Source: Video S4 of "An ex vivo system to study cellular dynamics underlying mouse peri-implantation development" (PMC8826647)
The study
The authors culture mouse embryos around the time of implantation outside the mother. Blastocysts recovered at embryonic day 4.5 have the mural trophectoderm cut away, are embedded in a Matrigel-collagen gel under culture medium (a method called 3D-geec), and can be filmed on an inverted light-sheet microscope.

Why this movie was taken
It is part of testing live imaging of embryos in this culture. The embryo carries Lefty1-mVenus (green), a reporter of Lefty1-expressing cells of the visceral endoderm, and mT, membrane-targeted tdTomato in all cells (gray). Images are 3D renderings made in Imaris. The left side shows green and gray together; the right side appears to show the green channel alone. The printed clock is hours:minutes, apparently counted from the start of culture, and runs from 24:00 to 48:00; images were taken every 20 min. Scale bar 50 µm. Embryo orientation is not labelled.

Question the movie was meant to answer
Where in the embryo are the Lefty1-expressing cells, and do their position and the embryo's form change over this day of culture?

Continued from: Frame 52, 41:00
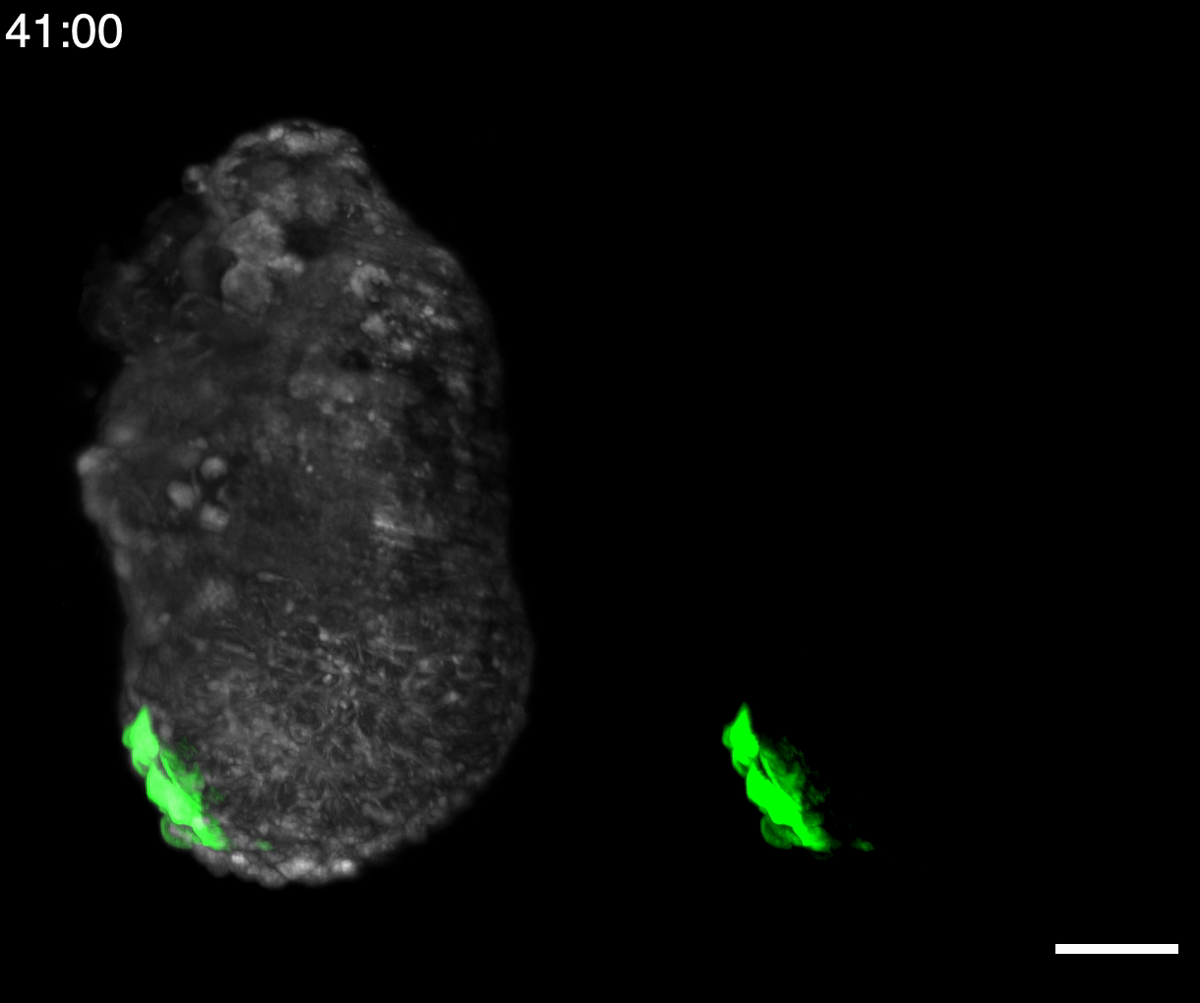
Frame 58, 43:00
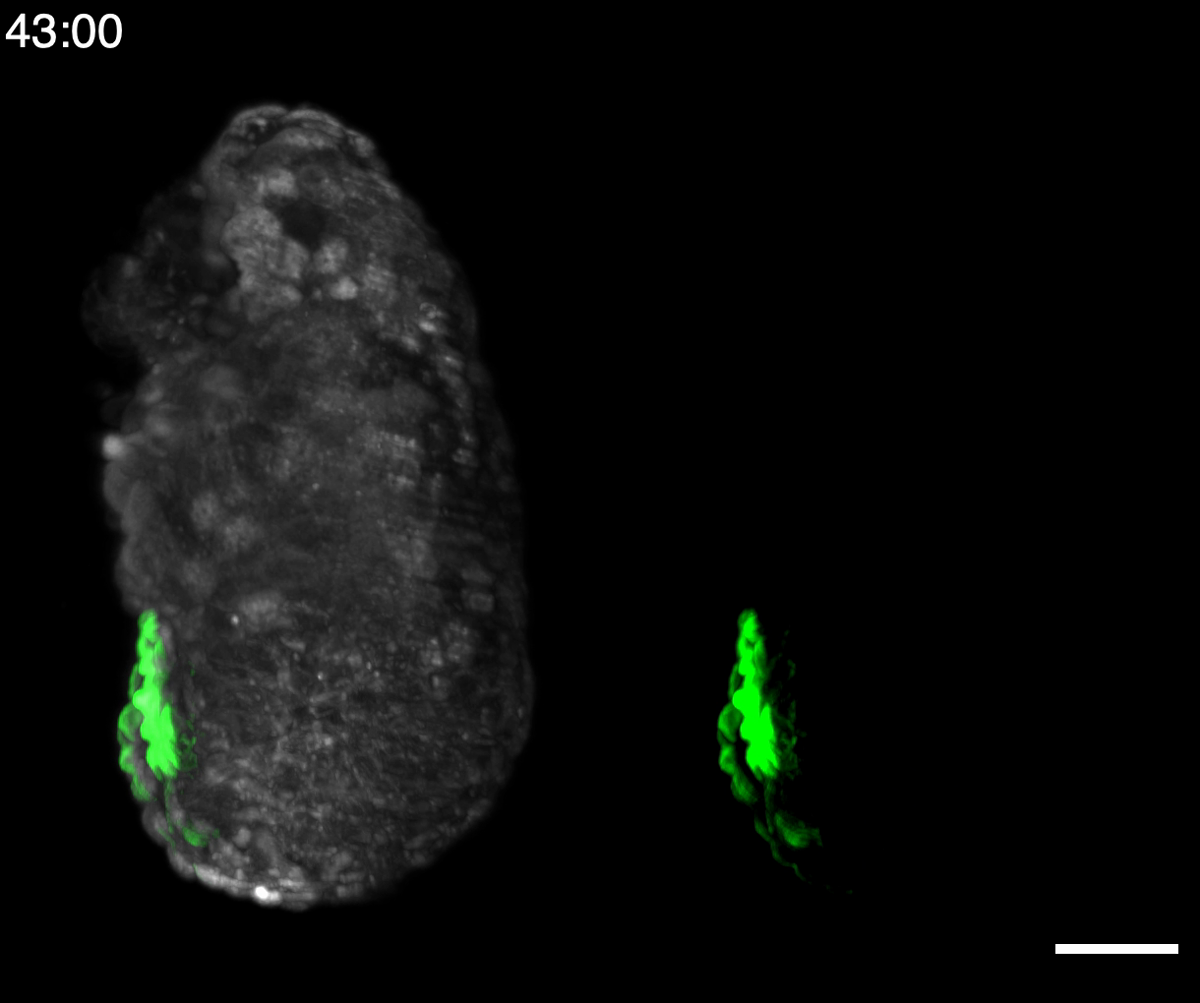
The Lefty1-mVenus visceral endoderm keeps climbing the presumptive anterior flank until about 42:00, then holds its place in the tissue. Its leading edge goes from about 75 to 111 µm above the distal tip by 42:00 while the tdTomato-bright cell above it stays near 174 µm, so the gap closes to about 63 µm. From then to 43:00 the front rises to about 123 µm, but the bright cell rises by a similar amount as the embryo lengthens, so this last part is mostly tissue growth. The rear of the bright cluster moves up by about 40 µm too, so most labelled cells are relocating together rather than the reporter domain merely spreading.

The migrating group strings out as it moves. A dimmer cell lags behind, and from 41:40 a thin labelled strand runs back toward the tip, probably stretched trailing cells or tethers that stay attached. The bulging outer cells remain in the layer. The front now nears the proximal limit of the fine-meshed epiblast; in other mouse embryos anterior visceral endoderm halts at the extra-embryonic boundary after 4-5 h of migration (PMC3042994), so stopping there would fit.

In the epiblast a fine curved membrane line shows at 41:40 and cells radiate from a centre again at 42:20, so it keeps a polarised core, but no lumen is resolved.

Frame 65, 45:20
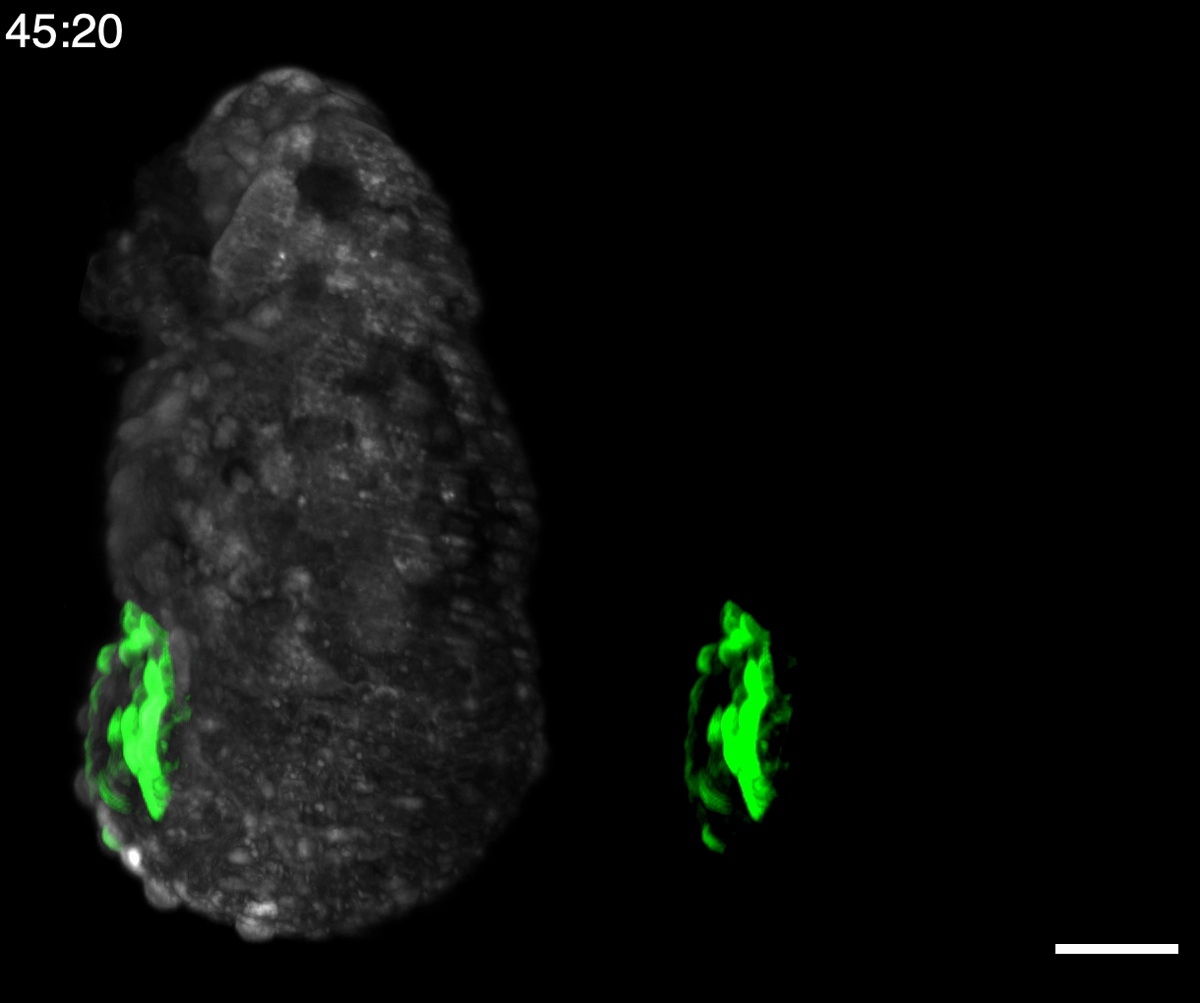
The Lefty1-mVenus visceral endoderm has stopped climbing relative to the tissue and is broadening on the presumptive anterior flank. Its front rises from about 123 to 140 µm above the tip, but the tdTomato-bright cell higher on this flank rises farther, from about 190 to 218 µm, so the endoderm between them stretches as the embryo grows. The bright band's rear makes no net advance, so the band lengthens from about 67 to 90 µm. Arrest near the extra-embryonic boundary would fit other mouse embryos, though that border is not labelled here.

The thin trailing strand disappears by 44:40, leaving a small labelled remnant. A bright tdTomato spot at the distal tip moves about 50 µm around toward the group, rising from about 7 to 34 µm above the tip, as if unlabelled endoderm is following. Labelled outer cell outlines separate from the main band, consistent with thickening or sideways spreading; because the bright flank cell also moves inward from the outline, a turn about the long axis probably contributes.

The embryo lengthens from about 330 to 355 µm, mainly after 43:40, with a lasting dark pocket in its proximal cap. In the epiblast, a curved apical-like line and then a flatter band reappear near the distal endoderm at 44:00-44:40. This fits a cup-shaped epithelium, but its lumen remains unresolved.

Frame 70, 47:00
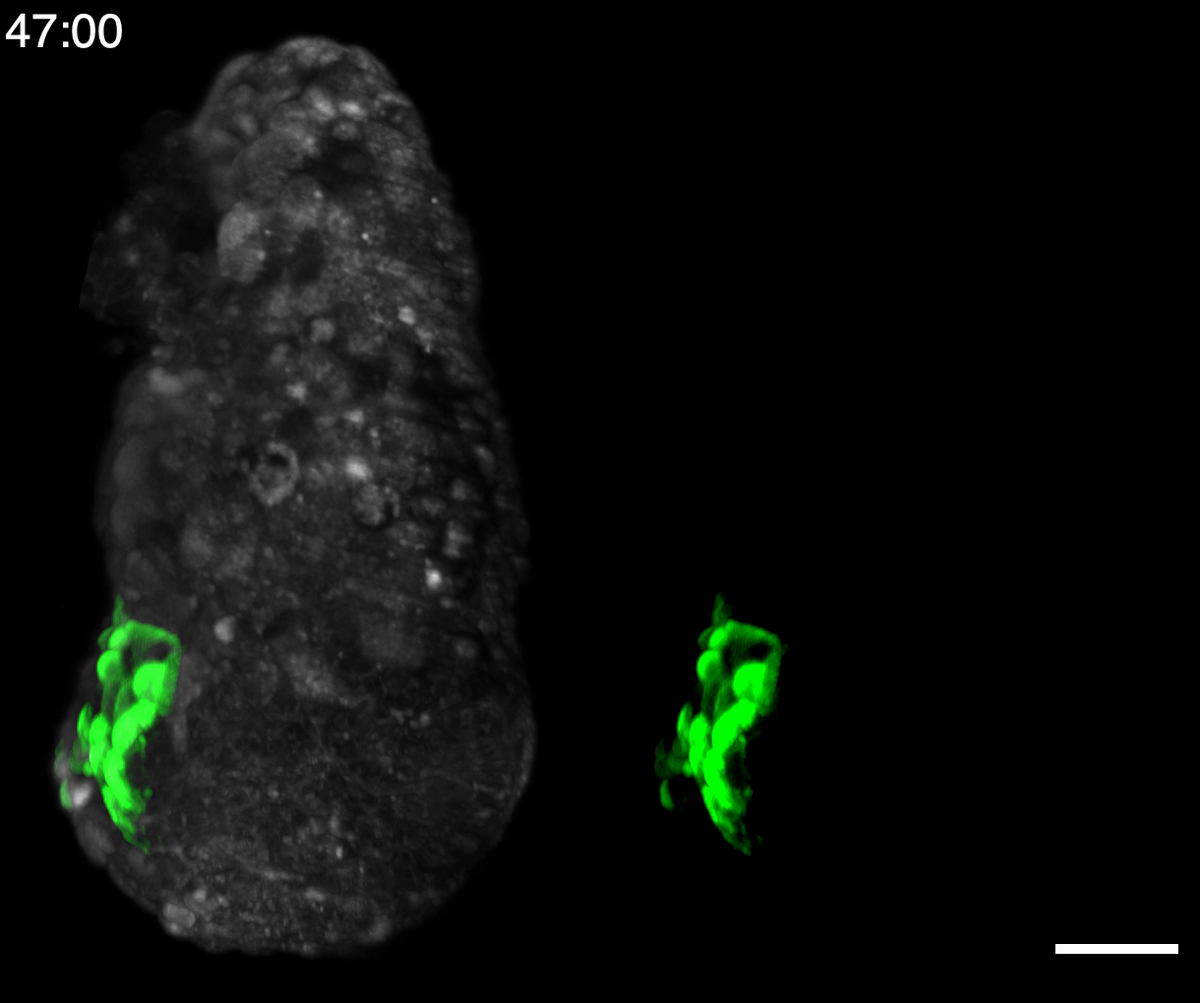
The Lefty1-mVenus visceral endoderm has essentially stopped climbing and is rearranging in place. Its main front stays about 135 µm from the distal tip, with only a faint point reaching roughly 10 µm beyond, while the embryo lengthens from about 355 to 372 µm, mostly proximal to the front and after 46:00. The labelled domain lengthens from about 90 to 105 µm and its narrow front broadens, with rounded cells and a less labelled gap now visible. Lateral spreading is described in mouse anterior visceral endoderm after it reaches the extra-embryonic boundary, and would fit, although a slight turn could also show the band more face-on.

The outlying labelled cells draw closer to the main group from 45:40. The tdTomato-bright endoderm spot and the small Lefty1 remnant beside it move proximally together, the spot by about 30 µm relative to the tip, suggesting that the surrounding endoderm still shifts while the front is held. The epiblast lumen remains unresolved.

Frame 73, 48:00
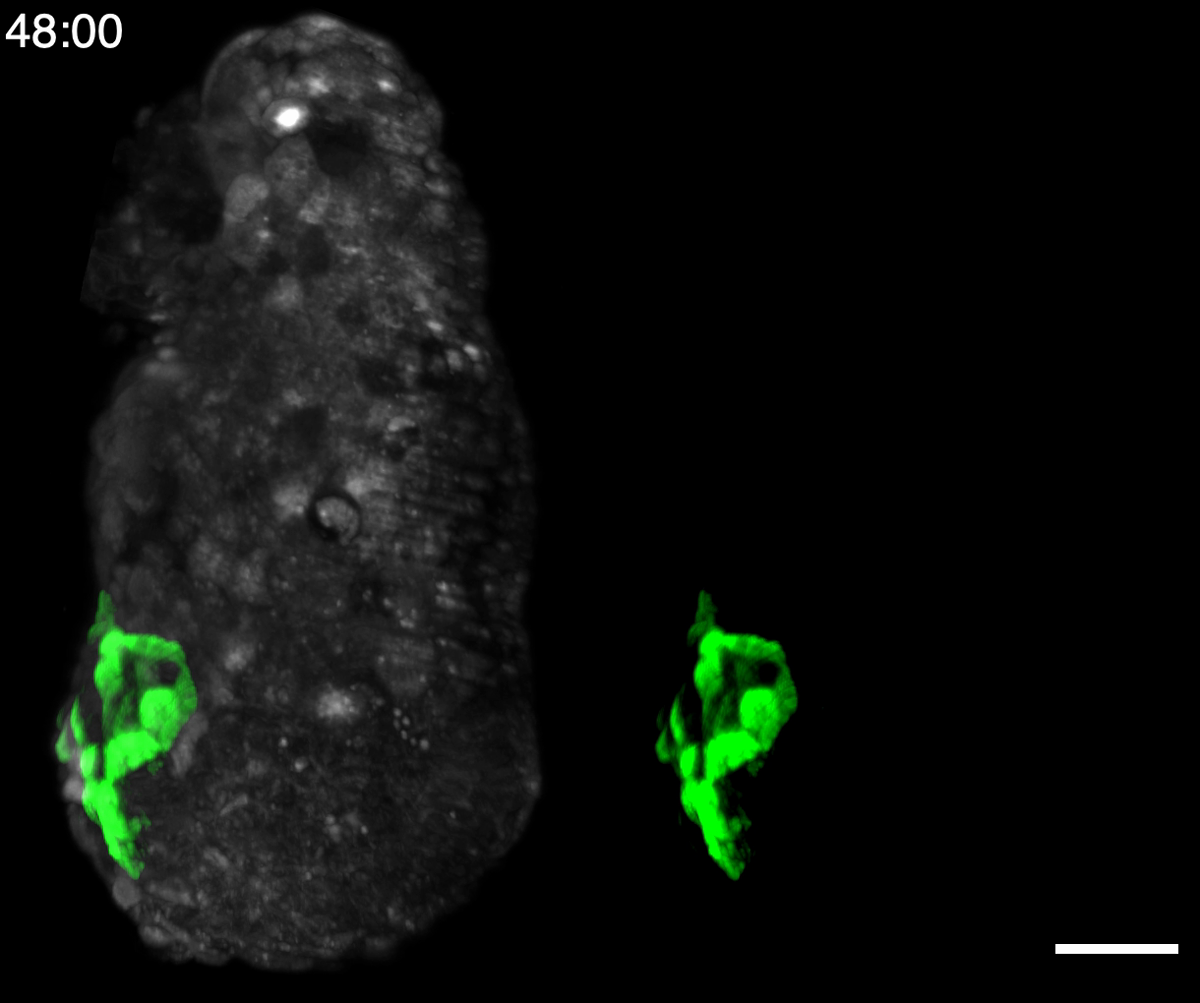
The Lefty1-mVenus visceral endoderm has finished climbing and is spreading on the presumptive anterior flank. Its main front stays about 137 µm from the distal tip, while the head of the group broadens from about 35 to 50 µm. A dim gap inside it enlarges until bright cells form an incomplete ring, suggesting that cells are flattening or exchanging neighbours. The rear slips about 5 µm distally by 48:00, and a thin point reaches about 17 µm beyond the main front, so the domain stretches rather than advances. A slight turn could exaggerate the broadening.

The embryo lengthens steadily from about 372 to 388 µm, essentially all proximal to the front, consistent with continued extra-embryonic growth.

Over this day of culture, the embryo more than doubles in length, and its Lefty1 cells move from the distal tip to one flank. That strongly supports anterior visceral endoderm migration without a uterus, although lumen formation remains unproven in this view.

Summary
The embryo grows an egg cylinder while its visceral endoderm, the outer layer that patterns the epiblast, sets up a signalling centre. In mice, distal endoderm cells secrete Nodal antagonists such as Lefty1 and move toward the future anterior. At 24:00 a few flat Lefty1-mVenus cells cap the presumed distal tip, below a rosette-like epiblast. The patch widens by 27:00, brightens, and by 33:00 its cells bulge and have drifted slightly. It sits clearly off-centre by 36:00, then consolidates without climbing until 38:40. Its leading edge climbs one flank, fastest between about 40:00 and 42:00, and then stops relative to the flank tissue, rising further only as that tissue grows. The group stretches and broadens until 48:00. Total reporter signal rises more than tenfold over the day. Meanwhile the epiblast's apical-like focus becomes a loose ring by 28:40 and a flat band by 38:20, and a band reappears at 44:00-44:40. This suggests rosette-to-cup remodelling. No lumen is resolved in these projections, in which tdTomato also dims to about half, but a companion embryo filmed in section opens a cavity by about 28:00. Growth is mainly proximal, consistent with extra-embryonic expansion and probably driven by proliferation. It is interrupted by abrupt shortenings of 14-19 µm at 34:40 and 36:40, when dark, probably fluid-filled spaces in the proximal cap collapse.

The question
Lefty1-expressing cells occupy the outer endoderm layer, first over the presumed distal tip (24:00, 30:00), then off-centre (36:00, 38:40), and finally along one flank (45:20, 48:00). Their front ends about 137 µm from the tip. Embryo form also changes: the compact body lengthens from about 160 to 388 µm and becomes a tapered cylinder.

The movie clearly answers whether position and form change. It only partly answers where the cells end up: that flank is probably anterior, but no posterior or extra-embryonic marker confirms this. Between 38:40 and 42:00 the front climbs from about 32 to 111 µm above the tip while a bright cell higher on the same flank stays at about 170-175 µm. Migration is therefore strongly supported over growth or simple tilting, although turning probably shapes the later broadening. A climb of about 3-4 h is close to the 4-5 h reported in other mouse embryos (PMC3042994).

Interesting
1. The proximal cap swells and collapses at 34:40 and 36:40; after the second collapse the epiblast's apical arc loses order and the Lefty1 group stalls until 38:40. Fluid pressure in embryo cavities might affect when endoderm can migrate. Confidence in the collapses is high, in the link low. Film several embryos in section with a lumen dye, then puncture the cap or block fluid transport and track the Lefty1 cells.

2. A tdTomato-bright spot in unlabelled endoderm moves from the distal tip toward the Lefty1 group, rising from about 7 µm above the tip at 43:00 to 65 µm at 47:00. A turn about the long axis would not raise it, so neighbouring endoderm may flow behind the migrating cells; confidence is moderate, because one spot could be debris or reflect a tilt. Photoconvert small endoderm groups, track nuclei in 3D, and ablate Lefty1 cells to see whether the flow stops.

3. After arrest, the group opens into an incomplete ring around a dim gap (48:00). Unlabelled cells may be intercalating, or labelled cells flattening or losing reporter; confidence is low on which. Combine a nuclear marker with permanent lineage labelling of Lefty1 cells and follow junctions.

